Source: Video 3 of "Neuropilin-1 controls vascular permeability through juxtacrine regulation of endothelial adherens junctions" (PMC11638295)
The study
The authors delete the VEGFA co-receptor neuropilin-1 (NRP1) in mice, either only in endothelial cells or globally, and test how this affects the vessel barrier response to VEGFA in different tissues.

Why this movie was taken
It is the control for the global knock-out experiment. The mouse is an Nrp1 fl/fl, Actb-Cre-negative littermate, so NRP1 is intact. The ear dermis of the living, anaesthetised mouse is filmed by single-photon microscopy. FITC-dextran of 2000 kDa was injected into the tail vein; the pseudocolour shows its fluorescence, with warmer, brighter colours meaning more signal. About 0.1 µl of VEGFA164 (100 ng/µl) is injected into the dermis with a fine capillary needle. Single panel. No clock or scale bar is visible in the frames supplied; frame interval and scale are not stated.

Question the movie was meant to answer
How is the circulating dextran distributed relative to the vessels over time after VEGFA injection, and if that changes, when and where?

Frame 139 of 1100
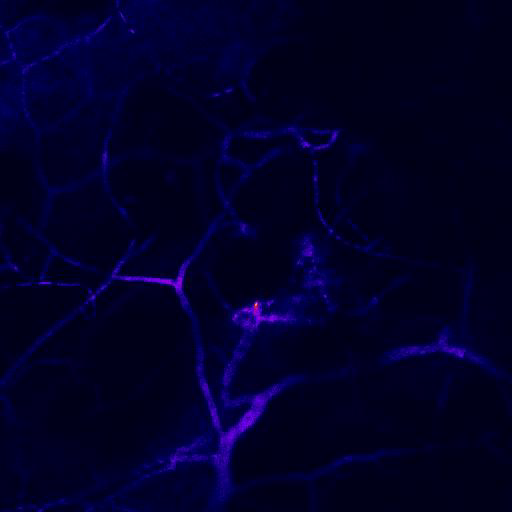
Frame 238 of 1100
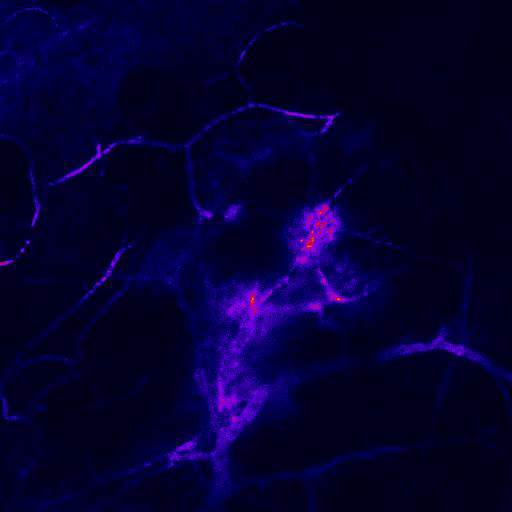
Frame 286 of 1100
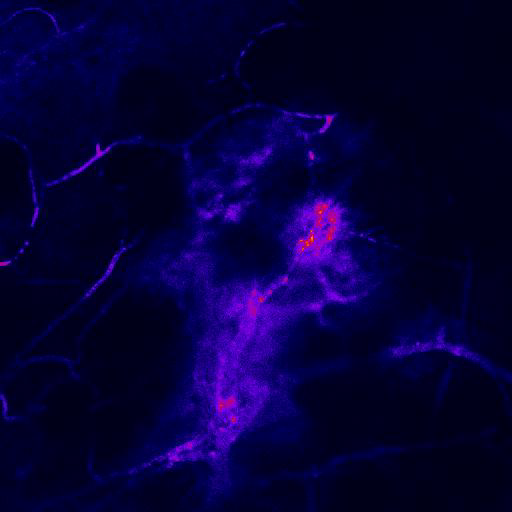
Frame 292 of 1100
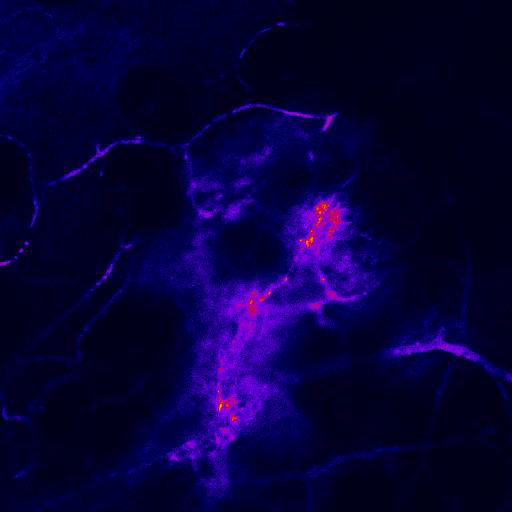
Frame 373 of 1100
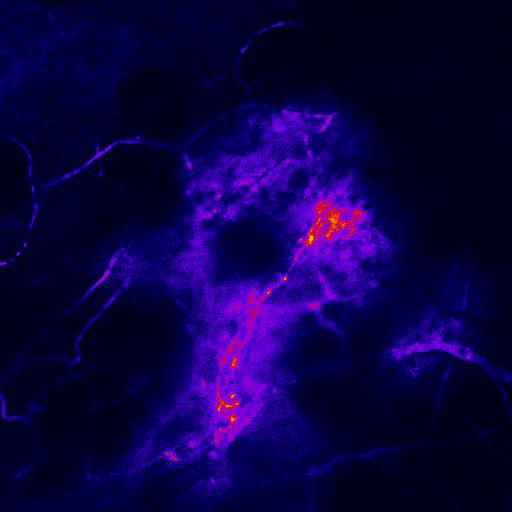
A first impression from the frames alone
Leak onset may follow vessel connection as well as distance from the first site. Frames: after frame 189 leak extends from the fine-vessel cluster and branch tip down to the confluence by about frames 205 to 238. The loop, which looks nearer to the first site, has only a small patch from about 215 and fills broadly at 319 to 359; the right-hand vessel, also apparently no farther than the confluence, starts at about 250. Knowledge: a factor spreading only by diffusion through uniform tissue should reach nearer vessels first. Inference: VEGFA may travel along a perivascular path or inside a punctured vessel, or the central branch may be a more responsive venular segment. Dextran tracking along the outside of the branch is a simpler alternative, and the true needle position is unknown.

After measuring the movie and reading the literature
Leak order is uneven, but cause is unsettled
In one mouse ear, vessels leaked in an order that did not follow distance from the first bright spot after VEGFA injection, but without the needle position or injected tracer the movie cannot tell spread along vessels from ordinary spread from another point.

The two tests that would settle this are missing: I could not locate the needle, and the tracer that Methods say was co-injected is not in the movies or figures I viewed. The order of leak is therefore seen; its cause is not.

In this one injection the vessels did not open in order of distance from the first bright spot. Median onset was frame 204-205 at the cluster and central branch, 211 at the confluence, 277 at the right-hand vessel and 303 at the loop top, although the confluence is 195 px from the cluster and the loop top 124 px. ROI placement matters: a small loop patch (223) precedes one confluence ROI (245).

The vascular reading depends on taking the cluster as the source. Leak began before the stated window, and by frames 139-149 the branch tip was also bright. From the cluster, vessel path predicts onset better than radius (rho 0.62 against 0.34); from the tip they nearly tie (0.78 against 0.75). A fitted radial centre near the tip predicts held-out sites at 0.75-0.81 for thresholds 4 to 10.

Several measurements go against that simpler account. At threshold 15 path is ahead (0.71-0.72 against 0.62-0.63). For onsets up to frame 285, path from the tip beats radius from the tip, and the fitted centre shifts with threshold. The confluence is 28 frames and the cluster 38 frames earlier than the radial fit. I rate ordinary spread from an off-centre point, with venular bias, at about 50%.

Wider vessels leaked earlier at a given radius here and in 3 of 4 other movies, and Fig. 2D counts more venular than capillary sites, but vessel identity was not measured. Leaked dextran blurs onsets, and a plane change at 187 makes loop times unreliable.

Across other movies, path was clearly better in 1 of 4; partial correlations favoured path in 2 and radius in 2.

The nearest paper opened, PMC6048163, scored only sites 50-100 um from the injection because diffusion, ligand concentration and pressure alter responses nearby. The source shows this field in Fig. 2C without an onset map. What remains new is an unproven comparison of path and radius; the authors' tracer channel could decide it.

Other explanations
1. Along-vessel or perivascular route for VEGFA (about 20%). For: every 'against' item above; Videos 1 and 7 partials; the front runs along the branch. Against: near tie from a tip origin at site level; 1 of 4 other movies clear, 2 of 4 leaning to radius. Path length also depends on my vessel mask and off-vessel penalty (5, 8 or 20), so small differences are not safe.

2. Vessel type or calibre as sole cause (about 15%). For: leaking sites wider (9.5 vs 8.0 px; wider in 5 of 5 movies); wider leaks earlier given radius in 4 of 5 movies (-0.25 to -0.43; Video 1 -0.09); paper Fig. 2D counts far more venular than capillary sites. Against: PMC6048163 reports similar responses in venules and capillaries near the injection; narrow loop vessels also leak. Vessel identity was not measured.

3. Passive tracking of leaked dextran along the branch as sole cause (about 10%). For: near-continuous onset down the branch. Against: loop patch and right vessel light up as separate foci.

4. Puncture with delivery inside a vessel (about 5%). For: cluster signal within about 10 frames of the first disturbance. Untested.

Focus change at 187 affects loop timing under every rival.

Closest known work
Nearest, opened: PMC6048163 (Honkura 2018). Same ear-dermis VEGFA microinjection; lag reproducible within 100 um; only sites 50-100 um away scored, to control for diffusion, high ligand concentration and interstitial pressure; lag <2 min; similar in venules and capillaries. Left as new: only an unproven radial versus along-vessel comparison of onset in the same field, which the passages read do not contain.

PMC9348850 (opened): arterioles resist and venules/late capillaries leak in ear skin, with histamine; no spread-path analysis in the passages read.

PMC11638295 (source, opened): venular versus capillary site counts.

PMC5924677 (search abstract only): perivascular tracer outflow in rat spinal cord; different tissue, no VEGFA leak.

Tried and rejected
Needle location from tissue displacement and loss of structure: failed; plane changes at 121-133 destroyed the match and the low-correlation centroid wandered from (363,147) to (215,304) to (267,344). The intensity-ratio dip near (250,300) during 125-135 is on the brightest vessel, so not used. Follicle as origin: poor (radial R2 0.03-0.21). Two origins, cluster plus tip: R2 0.22-0.40, worse than the tip alone in 6 of 8 settings, slightly better in the two with threshold 12 and onsets up to 285. Video 5 viewed only: leak confined to one vessel stretch. Videos 6 and 8 not opened.

